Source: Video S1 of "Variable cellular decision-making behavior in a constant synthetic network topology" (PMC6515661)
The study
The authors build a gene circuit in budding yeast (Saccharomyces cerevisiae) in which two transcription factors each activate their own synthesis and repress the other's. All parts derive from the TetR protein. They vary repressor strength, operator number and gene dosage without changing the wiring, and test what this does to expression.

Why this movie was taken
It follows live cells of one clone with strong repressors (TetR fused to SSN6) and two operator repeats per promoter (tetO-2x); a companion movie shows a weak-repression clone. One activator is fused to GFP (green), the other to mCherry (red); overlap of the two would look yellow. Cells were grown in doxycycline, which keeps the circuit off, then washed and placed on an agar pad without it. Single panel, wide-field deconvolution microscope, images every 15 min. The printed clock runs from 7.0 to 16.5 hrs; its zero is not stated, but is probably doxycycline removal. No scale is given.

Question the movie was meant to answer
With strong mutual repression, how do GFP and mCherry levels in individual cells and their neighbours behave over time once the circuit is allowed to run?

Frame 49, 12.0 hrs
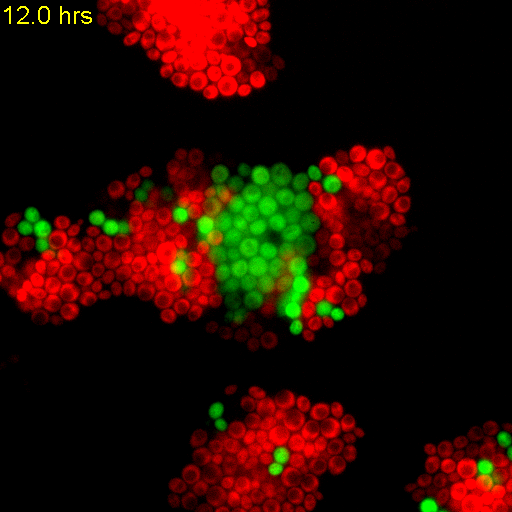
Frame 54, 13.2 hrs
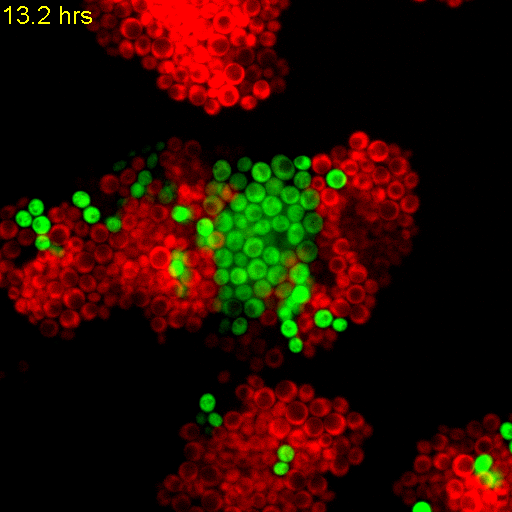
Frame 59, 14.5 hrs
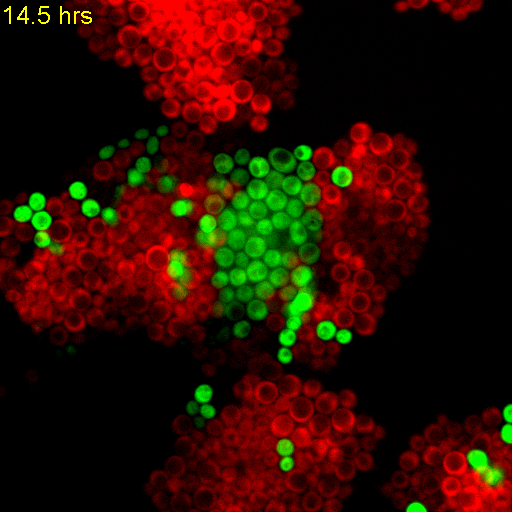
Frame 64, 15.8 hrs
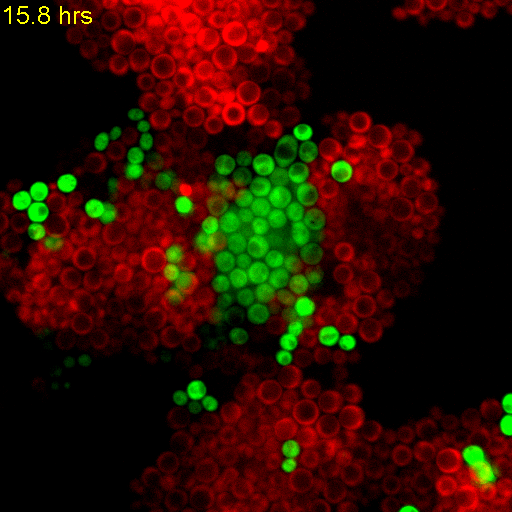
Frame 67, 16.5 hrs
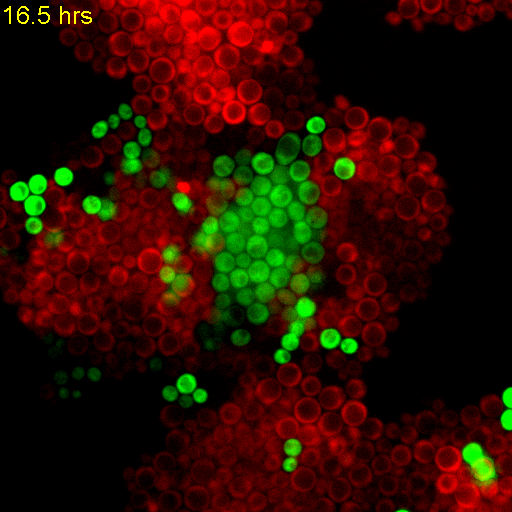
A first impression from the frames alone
Low multiplication is already present while late GFP cells are still dim, so high activator load may not be its cause. These cells brighten from barely detectable without clear division, and their groups hold only a few visible cells, although mCherry colonies on the same pad kept expanding. If heavy activator load were the only brake, dim or silent lineages should have multiplied freely beforehand. Inference: slow growth may come first and favour ignition because activator is diluted less, reversing the usual load explanation. The bright mCherry cells also keep budding, so total fluorescence alone does not predict slow growth. Unlit relatives could be invisible, which is the main weakness.

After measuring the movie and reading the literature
Late green yeast: earlier growth is unseen
Yeast cells that turn green late sit in small visible groups, but cells in this movie can multiply while dark, and nobody can see how fast these late cells grew beforehand, so slow growth before switching on is neither shown nor excluded.

The test this claim needs, division time before ignition in late GFP cells, cannot be run: their history is visible for none of them. What follows only narrows the possibilities.

Three late GFP groups are real. A five-cell chain at the upper edge appears at frames 51-53 and is still five cells at frame 67. A scatter at lower left goes from one visible cell to eight. A pair beside the lower colony gains two dim companions.

Few visible cells need not mean little multiplication. The file begins at clock 0.0 h, and faint spots mark unlit cells in two microcolonies. Both multiply in the dark: 3 to 14 spots in the later mCherry one, 6 to 16 in the later GFP one, with 0-2 in blank windows. On this count the GFP-fated one rose less, so I do not claim equal growth. Of 15 faint first appearances, six had no lit green spot within 16 px one frame earlier, so unlit cells were already there. Averaging at the late sites nevertheless showed no resolvable dark population. The mCherry benchmark slows as well, to lit-area doublings of about 5-11 h, so a chain that adds no cells in three hours is unremarkable.

The companion movie was harder on my first reading. Over frames 40-67 the two brightest of five colonies grow least, which suits load. But the brightest cluster already has seven cells at frame 20, when dim, and adds none by frame 36. At similar low brightness its area grows 1.28-fold in 1.25 h, against 1.59 to 2.59-fold in three others. This is one cluster of another clone, and the other areas include cells newly lighting up. A high synthesis rate could also burden it before protein accumulates. Still, it counts for slow growth first, and I raise that rival to about 15%.

The source figures show expression states and the text a silence of about four hours; I found no growth measurement, and the model has fixed protein loss. The nearest opened paper reports activator toxicity in a one-activator yeast tet circuit; a model already describes slow growth reducing dilution. Only the order of events would be new.

I judge that the apparent low multiplication is mostly a visibility limit: staggered ignition among unlit cells on a slowing pad (about 60%). Seen: late small groups, dark multiplication in two microcolonies, isolated ignitions. Untested: the late cells' own growth beforehand, and whether load or dilution matters. Brightfield or a constitutive marker would decide.

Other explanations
A. Activator load slows cells after ignition (about 40%; compatible with the best explanation). For: over frames 40-67 the 2 brightest of 5 companion colonies grow least, x1.9 and x1.8 against x2.7-3.3; toxicity in a yeast tet circuit is published. Against: the brightest cluster stalled before it was bright (see B); mCherry colonies keep expanding.
B. Slow growth first, favouring ignition by less dilution (about 15%, raised after checking). For: the companion cluster has 7 cells at frame 20 and still 7 at frame 36; at GFP/mCherry 26/14 its area grows x1.28 in 1.25 h, against x2.59 at 21/6, x2.12 at 16/9 and x1.59 at 24/11 in other colonies. At 50/44 it grows x1.16, against x1.33 at 57/45 in one colony but x1.12 at 49/45 in another. Those areas include cells newly lighting up, and n=1 cluster. It also became visible first and brightened fastest, so a high synthesis rate could burden it before protein accumulates. Against: multiplication in unlit microcolonies; about 7 cells in both this cluster and its neighbour at frame 23.
C. Rim or nutrient position (about 15% as main cause): late starters lie at edges, where cells are also easiest to resolve. Not testable.
D. Display clipping (contributes, near certain): background is clipped to zero, so ignition looks late and cells small. It cannot create the brightening.

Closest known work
Nearest opened: PMC3325171 (passages). Same: yeast, tet activator with positive feedback, high expressers divide more slowly, dilution governs exit from the high state. Different: one activator; slowdown follows toxicity; the authors separate it from growth-mediated feedback.
PMC9518899 (opened, passages): model in which expression slows growth and slow growth reduces dilution, in self-activation and toggle circuits; cites loss of self-activation by fast dilution. It contains the proposed mechanism; no yeast lineages or order of events.
PMC12151482 (opened, passages): model of a growth-inhibiting protein diluted by growth; no two-activator circuit.
PMC10853785 (not opened, abstract): growth feedback.
Left as new, if true: only the order of events, slow growth before ignition, in a two-activator yeast circuit. This was not found in 8 searches and is not shown here.

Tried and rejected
My own first reading, that the companion cluster slowed only after it became bright, is withdrawn: matched-brightness growth went against it. My statement that the GFP-fated microcolony was no slower is also withdrawn (x2.7 against x4.7). Late-site averages found no resolvable population of dark cells, only a few red specks at lower left; this weakens the hidden-relatives reading, though autofluorescence there may be below the clip. Large-window spot counts were swamped by noise. Peak counts in the dense central colony plateau through overlap. The automatic appearance count gave 27 events, contaminated by tracking jitter in bright cells; only 15 faint ones are used.

